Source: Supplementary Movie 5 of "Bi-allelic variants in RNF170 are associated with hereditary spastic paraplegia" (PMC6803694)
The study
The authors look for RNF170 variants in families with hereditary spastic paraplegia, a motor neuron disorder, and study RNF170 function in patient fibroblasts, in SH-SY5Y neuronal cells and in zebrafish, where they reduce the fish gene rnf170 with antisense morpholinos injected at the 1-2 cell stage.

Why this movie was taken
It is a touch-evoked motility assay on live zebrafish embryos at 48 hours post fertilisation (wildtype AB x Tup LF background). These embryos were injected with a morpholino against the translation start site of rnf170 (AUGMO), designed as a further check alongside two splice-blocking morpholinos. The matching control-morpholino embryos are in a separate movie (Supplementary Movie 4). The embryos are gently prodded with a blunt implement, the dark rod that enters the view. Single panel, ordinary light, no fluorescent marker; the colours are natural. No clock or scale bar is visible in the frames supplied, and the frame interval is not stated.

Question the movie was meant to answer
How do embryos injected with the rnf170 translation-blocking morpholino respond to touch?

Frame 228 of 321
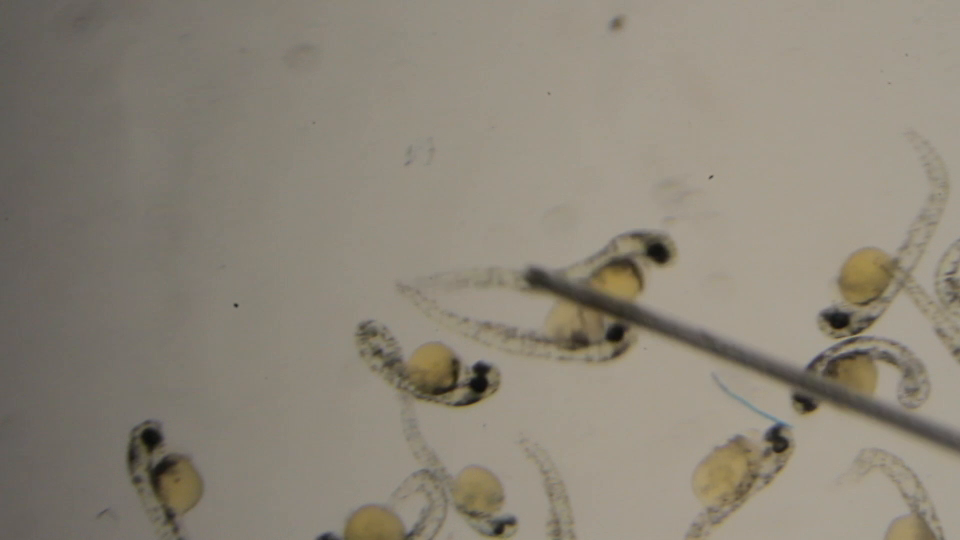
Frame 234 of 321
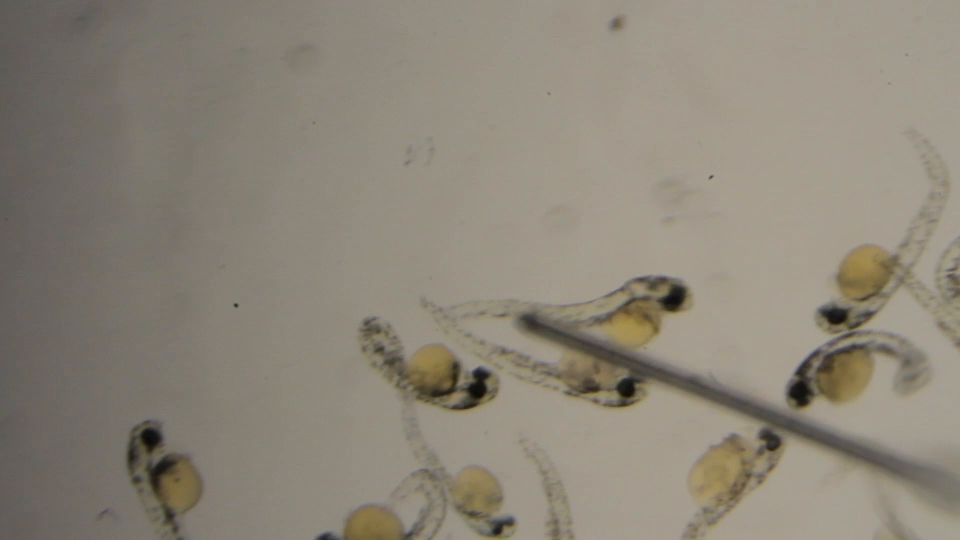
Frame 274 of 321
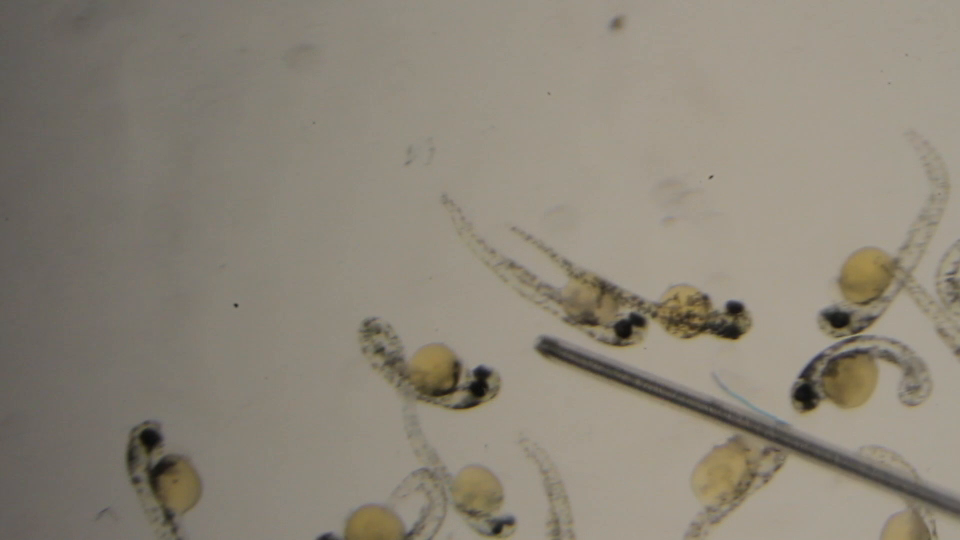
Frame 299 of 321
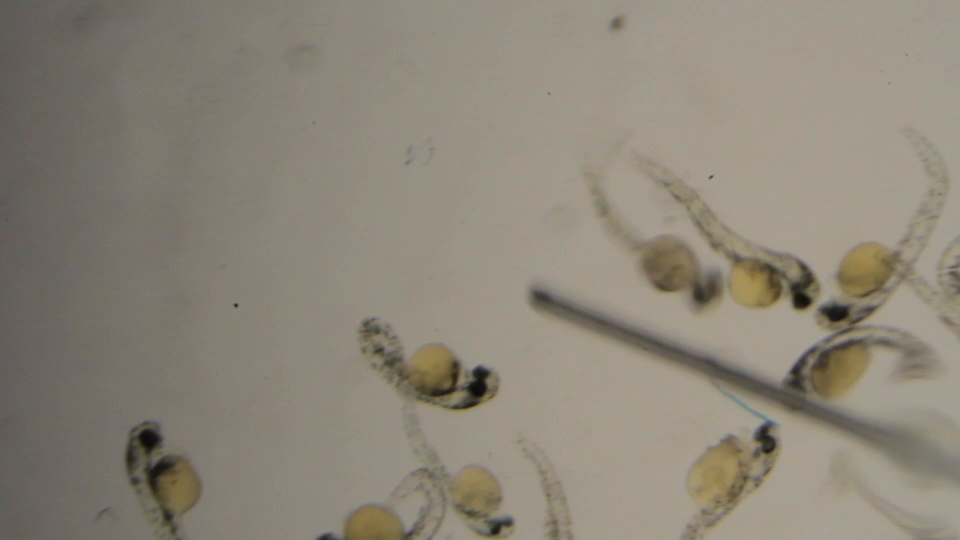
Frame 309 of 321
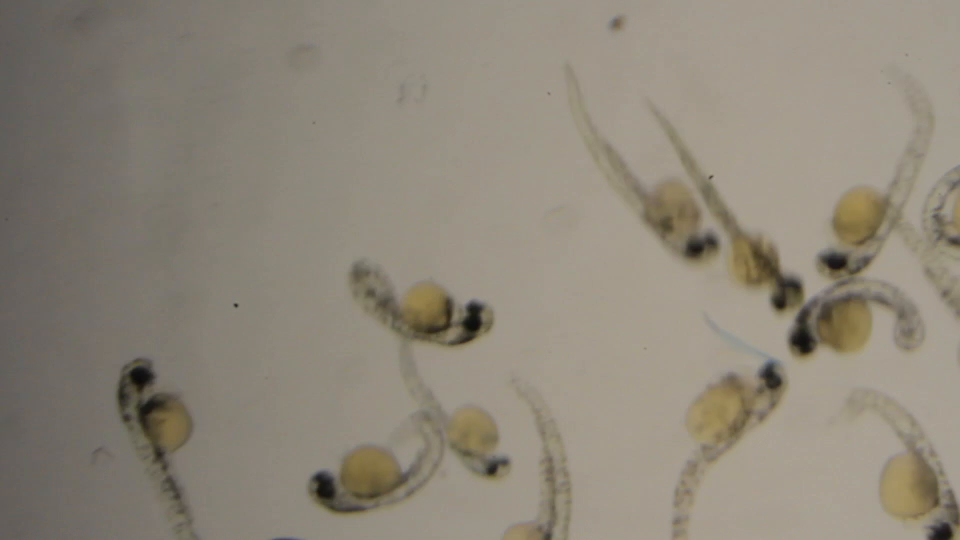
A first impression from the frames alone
Unproductive bouts whip head and tail about a nearly fixed yolk, while the productive swim keeps the head steady. In the bouts that gain little distance (frames 247 and 302, and the single burst at 183) the yolk stays fairly sharp while head and tail both smear widely. In the travelling swimmer at frames 55 and 65 the head is clearer and the tail carries most of the blur. The notes record poor conversion of beating into travel but not this difference in pattern. Forward swimming needs a bending wave that travels from head to tail. Large head yaw about a central pivot fits near-synchronous, coil-like bending with little thrust. Inference: intersegmental timing could be abnormal, or an earlier coiling pattern retained through delay, rather than muscle simply being weak. Body view, a heavy yolk and exposure time could also contribute.

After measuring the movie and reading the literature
Head blur follows body roll in two embryos
In two zebrafish embryos the head began to blur widely from side to side as the body rolled from side view to top or bottom view, and embryos with this blur could still travel, so the blur difference alone does not show faulty swimming coordination.

The first reader saw that in bouts gaining little distance the head and tail blur about a clear yolk, while a travelling embryo has a clearer head, and suggested faulty head-to-tail timing or a retained coiling pattern.

What the movies cannot test comes first. No beat phase or frame rate is available. Controls leave in one to three frames, smeared along their whole length, so they cannot be compared in the same view. My head-width measure failed: it gave a narrower head in the arched bout than at rest, opposite to what is visible, and peak head contrast did not separate the views. View and smear were therefore scored by eye, unblinded.

The blur is there in all three named events. The nearly fixed yolk holds in two of the three, both with the rod touching or near. In the main bout the yolk advances 49 px over 14 frame steps.

A steady head is not required for travel. Of five smear events scored, three travel: the main arched bout; a neighbouring embryo at frames 44-52, moving about 172 px in eight steps; and one E4MO embryo in Movie 3, following a path of about 448 px. The neighbour is also fast in its last two frames, when its head is clearer. The looping swimmer averages 11 px per frame and its head also smears at 52-53 and 61-64.

In two animals smear begins as the body rolls from side view to top or bottom view. The arched embryo has a sharp head at 239, smears by 242 and stops with both eyes visible. The E4MO embryo does the same from 174 to 222. A third is suggestive. Since fish bend sideways, side view hides yaw. But roll coincides with the start of beating, and the looping swimmer's smears come without a clear roll, so the cause is inferred.

The source passages read report loss of movement and comparable AUGMO defects, with no kinematics. Image panels of Supplementary Figs 5-7 were not opened. The nearest opened paper, PMC8921517, links head yaw to coordination but says stable-head swimming matures after 2 dpf, so yaw at this age is unsurprising.

Judgement: viewing angle with exposure blur is the likeliest main source of the contrast, about 65%. What the counterexamples show more firmly is narrower: head smear does not by itself mark an unproductive bout. A coordination defect is untested, not refuted.

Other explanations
1. Abnormal intersegmental timing or retained coiling, about 10%. For: C-shaped bending goes with large yaw in older larvae (PMC8921517); 2 of 5 smear events gain little. Against: 3 of 5 travel. Phase is untested, so not excluded.
2. Ordinary recoil yaw of a 2-day embryo with a heavy yolk, about 15%. For: PMC8921517 says stable-head slow swimming matures between 2 and 4-5 dpf. Against: does not by itself explain clear heads in side view. It may add to rank one. Untested: controls cannot be scored.
3. Rod contact or crowding, about 10%. For: 183 and 300-304 are touched or close to the rod. Against for 241-251: rod gone by about 241.
4. Weak muscle or body arch: could slow travel, does not explain where blur falls. Untested.
5. Frozen or repeated frames: lowest frame change in the main movie 0.87; none below 0.3 in the others. Not supported.

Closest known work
PMC8921517 (opened in passages): 4-5 dpf larvae keep the head stable in slow swimming, unlike 2 dpf; ablating MCoD neurons gives more C-shaped bends and more head yaw. Same: yaw linked to head-tail coordination. Differs: older larvae, slow swimming, ablation, no rnf170. It makes yaw at 2 dpf unsurprising. Left as new here: nothing established; only that smear and travel coexist in three morphant events.
PMC6803694 (source, opened in passages): motility loss only.
PMC4118878 and PMC6141775: search results only, not opened.
A search for rnf170 zebrafish found no other rnf170 zebrafish study.

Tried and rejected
Head-width measure: failed its positive control and ran opposite in the arched bout. Peak head contrast: does not separate views. Automatic tracks of the neighbour (44-59) and of 298-308 jumped to other fish; hand-seeded again in a check. Control comparison in Movies 1 and 4: not possible. Frame rate: not recoverable, only PNG files. Tail-envelope nodes as evidence of a travelling wave: dropped, since several beats may share one exposure.

